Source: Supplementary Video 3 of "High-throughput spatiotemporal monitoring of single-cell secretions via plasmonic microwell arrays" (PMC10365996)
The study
The authors place single cells in open-top PDMS microwells on a gold film perforated with nanoholes. Molecules binding to the film change the transmitted light, so a camera can map secretion around each cell without labels while also imaging the cell itself.

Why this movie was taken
It is the optical recording of one representative mouse hybridoma cell (anti-CD45.1, IgG-producing, no secretion inhibitor) on a surface coated with protein A/G, which captures IgG. The cell's secretion map is a separate movie and is not shown here. Single panel, greyscale transmitted-light image through the gold nanohole film (near-infrared LED, 20x objective); no fluorescent marker. The yellow line is the cell boundary drawn by a machine-learning tracking algorithm. The round structure is the microwell, 200 µm in diameter by design; there is no scale bar. 51 frames, 10 min apart, printed clock 0 to 500 min.

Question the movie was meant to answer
What do the cell's position, outline and morphology do over the recording, and does the tracked boundary follow the cell?

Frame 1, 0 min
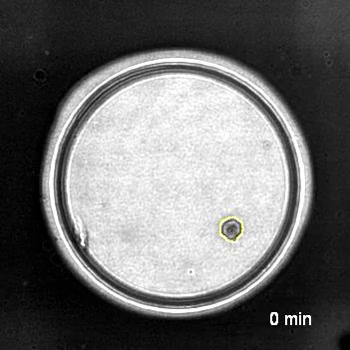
A single mouse hybridoma cell, a B-cell/myeloma fusion, sits alone in an open-top microwell and is expected to make anti-CD45.1 IgG continuously. In such cells, antibody chains are folded and assembled in the endoplasmic reticulum, pass through the Golgi, and leave in vesicles that fuse with the plasma membrane. Released IgG diffuses outward, and protein A/G on the gold floor captures it by its Fc region. That binding is mapped in the separate secretion movie. This one can show only where the secreting source lies and what shape it takes, through the light the cell absorbs and scatters, so secretion itself cannot be read from it. Hybridomas usually grow in suspension or loosely attached, so the cell could stay put, drift, crawl or divide over the next 500 minutes.

At the start the cell is compact and roughly round, about 18 µm across if the well floor is 200 µm wide, lying some two-thirds of the way from the well centre to the wall. Its dark, continuous edge and textured interior, darkest in the middle, suggest an intact membrane around a dense nucleus or organelle mass, though viability is not tested. One small bump on the margin away from the centre may be a short protrusion or bleb. The tracked boundary encloses the whole cell, bump included, but unevenly: it stands about 2 µm off the cell on the side facing the well centre and almost touches it on the side facing the wall.

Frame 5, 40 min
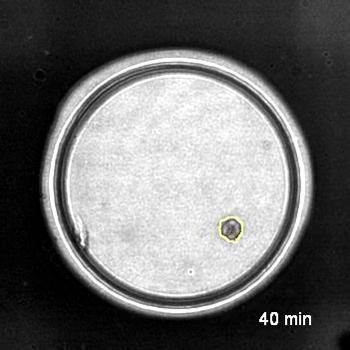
The hybridoma cell holds its place for the first 40 minutes and stays rounded: its centre moves by no more than about a micrometre, and it neither spreads nor crawls. Gravity and still medium in the well could be enough to keep it there. Weak adhesion may help, perhaps including protein A/G gripping IgG at the cell surface, but nothing here tests that. Any IgG it releases would therefore start from a nearly fixed point.

The cell is not inert, though. Its margin shifts subtly between rounder and more angular, and the darker and lighter patches inside it rearrange from one frame to the next. Cortical actomyosin activity and organelle movement would probably produce this, although slight rolling or a focus change could look similar. The small bump stays on about the same side with varying prominence, so it shows no sign of growing into a leading edge. The tracked boundary keeps enclosing the whole cell, and its small kinks are too slight to count as shape change.

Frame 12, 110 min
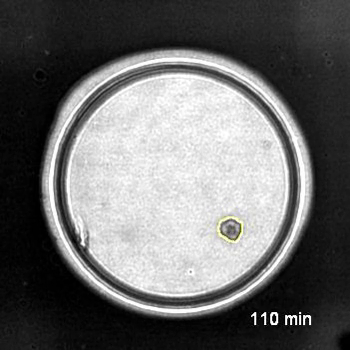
The hybridoma cell stays anchored at the same spot through 110 minutes, with its centre still within about a micrometre of where it was. It does not enlarge lastingly, spread or begin to divide. A freely floating cell would probably have wandered over this time, so the stillness fits a cell resting on or weakly held by the floor, though it cannot say which.

Its outline keeps flexing: about 13% longer than wide at 50 minutes, round again by 60, drawn out by about 15% along the line from the well centre to the wall at 70, nearly round at 80 to 100, and more angular at 110, with blunt corners toward and away from the well centre. Because each stretch reverses within one 10-minute step, local, short-lived changes in cortical tension are a more likely cause than sustained polarisation for crawling. The 110-minute shape is too recent to call a trend. The tracked boundary follows these changes and still encloses the cell, so the position of the potential IgG source remains well defined.

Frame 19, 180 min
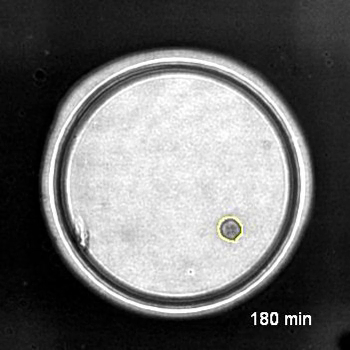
The hybridoma cell relaxes out of the angular shape it had at 110 minutes, so that shape was not the start of crawling. It is rounder by 120 minutes, drawn out toward the nearby wall by about 16% at 130, and close to round from 140 through 180. Its centre shifts by no more than about 1.3 µm and comes back. Fairly even cortical tension would produce this rounding. Mitotic rounding is an alternative, but the cell is barely wider at 180 than at 110 minutes and shows no furrow.

The dark patch in the middle of the cell fades over this interval while the edge stays as dark, so the cell interior absorbs or scatters less light. Organelle rearrangement, uptake of water or a change in cell height could each cause this.

The small bump reappears on the margin facing the nearby wall: clear at 120, absent around 140 to 150, and pointed again by 170 to 180. Its return to roughly the same side suggests a persistent local site, perhaps a weak patch of cortex that blebs or a small adhesion point, and argues against much rolling. Blebs in other cells typically grow for 10 to 30 seconds and retract over 1 to 2 minutes (PMC4632591), so frames 10 minutes apart cannot tell one bump from repeated ones. The tracked boundary bends with the bump and keeps enclosing the cell.

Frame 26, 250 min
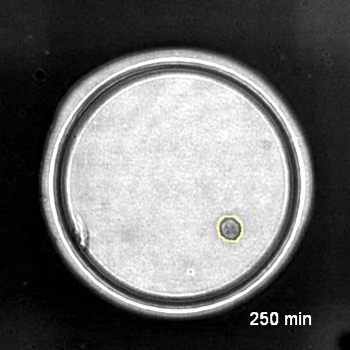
The hybridoma cell begins to widen steadily while remaining rounded and in place. Its diameter rises from about 19 µm at 180 minutes to 20 µm at 250, a gain of roughly 5% that builds from frame to frame, while its centre stays within about a micrometre. The dark interior keeps lightening over the same time. Growth, water uptake or flattening onto the floor would each make a cell broader and paler in this view. Flattening or swelling probably contributes, because one hybridoma line doubled in about 24.5 hours (PMC4910301), and growth at that rate would add only about 1% to the diameter in 70 minutes. The texture of the floor stays equally sharp, so a plain loss of focus is an unlikely cause.

The cell shows no furrow, which is unsurprising at such doubling times, and no shrinkage, widespread blebbing or fragmentation, so nothing here suggests apoptosis, although viability remains untested.

The small bump is still pointed at 190 minutes, flattens by 200, returns around 220 to 240, and is hard to see by 250. This coming and going on the wall-facing side, without forward movement of the cell, further weakens the idea of a crawling front. A locally weak cortex that bulges and is pulled back by actomyosin probably fits better, but slight tilting of a fixed bump could look the same. The tracked boundary kinks with the bump and still encloses the cell.

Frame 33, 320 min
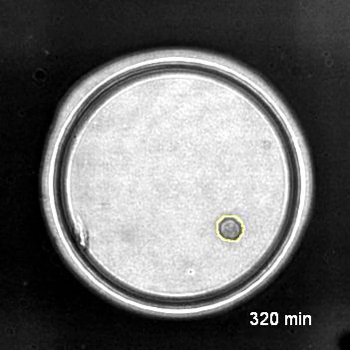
The hybridoma cell keeps widening without leaving its spot. Its diameter goes from about 20 µm at 250 minutes to nearly 21 µm at 320, continuing the rise already under way, and its centre stays within half a micrometre. The increase is larger than the scatter between neighbouring frames. Growth between divisions could add volume slowly, and swelling or slight flattening onto the floor could widen the cell further without growth; cell height is not visible, so these cannot be separated here.

The interior lightens a little more and the dark edge becomes a broader rim all round, which would fit a cell that is changing height or moving its organelles as it widens. The membrane edge stays sharp and neither a furrow nor fragmentation appears, so nothing here indicates division or breakdown. Any IgG it releases would still come from a nearly fixed source.

The cell is now about 10% longer along the line from the well centre to the wall than across it, and its wall-facing margin is slightly angular at 260 and 280 minutes without extending further, which fits continued local cortical flexing. The tracked boundary widens along with the cell and still surrounds it.

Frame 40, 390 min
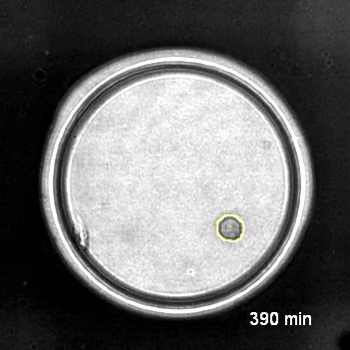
The hybridoma cell briefly elongates and then largely rounds up again without leaving its spot. From 320 to 340 minutes it is only slightly oval. At 350 its wall-facing margin is more drawn out, it recovers by 360, and at 380 the whole cell is a blunt oval about 16% longer than wide, stretched along the line from the well centre to the wall. By 390 it is back to about 9%, with its centre within about half a micrometre of its 320-minute position.

This involves more of the cell than the earlier bump, yet it mostly reverses within one 10-minute step. A temporary imbalance in cortical actomyosin tension probably let the cell stretch before the cortex pulled it back; a slight tilt of an uneven cell could look similar. No furrow forms, so the oval was not the start of visible division.

Beneath this flexing the cell still widens, but more slowly, from about 20.6 µm at 320 minutes to 21.2 µm at 390, while its interior has almost stopped lightening. The slow enlargement is therefore levelling off. The tracked boundary lengthens and rounds with the cell, so it follows real shape change here.

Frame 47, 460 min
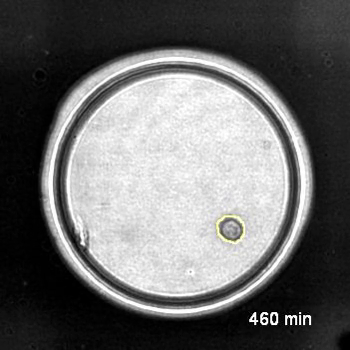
The hybridoma cell stops widening and instead becomes lopsided inside. From 390 to 460 minutes its diameter holds near 21 µm and its centre stays within about a micrometre. From 410 minutes the dark rim thickens on the side facing the well centre, from about 3 to 4 µm, so the pale, rounded interior lies toward the wall. The interior itself gets no paler. Cytoplasm or organelles gathering on one side of the nucleus would produce such a crescent, and so could a cell tilted or thicker on that side; without a label the pale body cannot be identified.

The cell also stays drawn out, about 13 to 17% longer along the line from the well centre to the wall from 400 through 460 minutes, with a blunt corner toward the well centre at 410. Unlike the oval at 380, this mild elongation does not reverse within the interval. It is not accompanied by crawling, so sustained but weak polarity of the cortex or of the cell contents is a more likely reading than a leading edge.

No furrow or fragmentation appears, so there is still no visible division or breakdown, and any IgG it releases would come from the same small area. The tracked boundary bends with the margin and still encloses the cell.

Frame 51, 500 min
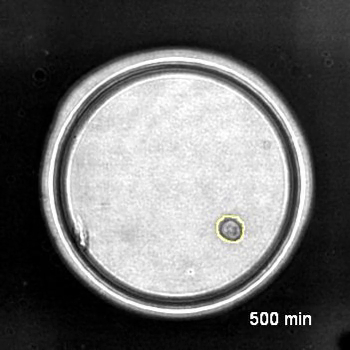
The hybridoma cell ends the recording single and within about a micrometre of both its 460-minute and its first position, but it is wider, paler inside and more oval than at the start. It is now about 21 µm across, compared with 18 µm at 0 minutes.

Its cortex is still flexing. The cell reaches its most elongated shape, about 19% longer than wide, at 470 minutes, pushes a dark, blunt corner toward the well centre at 480, and has largely drawn the corner back by 490 to 500, although it stays oval. The corner rises from the side where the dark rim had thickened, so a local gathering of cytoplasm or a weakening of the cortex there could have fed it. It faces away from the wall, so the earlier weak site on the wall-facing margin cannot explain all the bulging; shifting actomyosin tension around the cortex probably fits better, though slight rolling remains possible.

The pale, rounded interior could be the nucleus, but without a label, cell height or tilt could also produce it.

Over 500 minutes the cell shows no migration, division or fragmentation. Its corners and bumps are reversible, while its widening is not. The tracked boundary bends around the 480-minute corner and retracts with it, so it follows the cell. The potential IgG source therefore stayed nearly fixed, though secretion and viability remain untested here.

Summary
A hybridoma cell is expected to assemble IgG in its endoplasmic reticulum and release it through the Golgi and secretory vesicles. Protein A/G on the floor then captures the antibody. This movie shows the source cell, not its secretion. From 0 to 500 minutes the cell stayed single and within about 2 µm of its starting place, perhaps through gravity or weak adhesion. Its margin kept flexing: drawn out at 50, 70 and 130 minutes, angular at 110, close to round from 140 to 180, oval at 380, and blunt-cornered toward the well centre at 480. Each of these largely reversed within 10 to 20 minutes, probably through shifting cortical actomyosin tension, with no crawling, furrow or fragmentation.

Three slower changes did not reverse. The cell widened from about 18 µm at 0 minutes to 20 at 250 and 21 by 400 (assuming a 200 µm floor), nearly all of it between about 150 and 400 minutes. Its dark interior lightened, mostly before 320 minutes. Late on, it became mildly oval along the line from well centre to wall, with a thicker dark rim on the side facing the well centre.

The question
The movie answers this clearly for position and gross shape, and partly for fine morphology. The cell stays put, as the 0, 250 and 500 minute frames show. Its outline changes mildly and reversibly on top of a steady widening of about 15% in diameter. The tracked boundary encloses the cell throughout, bending with its corners and widening with it, so it follows the cell. However, it is offset: it lies about 2 µm outside the dark edge toward the well centre and almost touches the cell toward the wall. Its kinks are coarse, and a nearly stationary cell is an easy tracking test. Secretion, viability and cell height cannot be judged here. In the companion secretion map (Supplementary Video 4) a ring of signal forms around the same position, faint before about 150 minutes and building from 160, first on the side facing the well centre. Signal that close to the cell edge could also be affected by the cell's own shape and by where the boundary is drawn.

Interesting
1. The cell widens by about 2.5 to 3 µm between 150 and 400 minutes and then stops. I am fairly sure of the widening: the floor stays equally sharp while it happens, and in the study's two other single-hybridoma movies one cell (type III) widens by about 10% and the other (type I) does not, so it is not an imaging drift common to all. I am unsure of its cause. One hybridoma line doubled in about 24.5 hours (PMC4910301); growth at that rate would add only about 4 to 5% to the diameter in this time, so swelling or flattening probably contributes. It roughly coincides with the rise of the secretion map, which does not show that one causes the other. Confocal or quantitative phase imaging would separate volume and dry mass from spreading, and osmolarity controls would test swelling.

2. A bump recurs on the wall-facing margin (0, 120, 180 to 190, 220 minutes), whereas corners face the well centre at 410 and 480. Local cortical weakness or shifting contractility could cause this. I am fairly sure of the shape changes, but not of the mechanism. Imaging every few seconds with labelled actin and membrane, with and without blebbistatin, would distinguish blebs from rolling or adhesion.

3. The interior lightens gradually from the first hours and levels off by about 320 minutes, and from 410 the dark rim thickens toward the well centre, where the 480-minute corner then forms. Both other hybridomas also lighten inside, with or without widening, so the lightening may be a general response to the well or a slow imaging change. The one-sided rim could mean organelles gathering beside the nucleus, or a tilt. Confidence in the cause is low. Live nuclear and endoplasmic reticulum dyes with focal stacks would test it, and alignment with the secretion map could show whether the thick side secretes more.

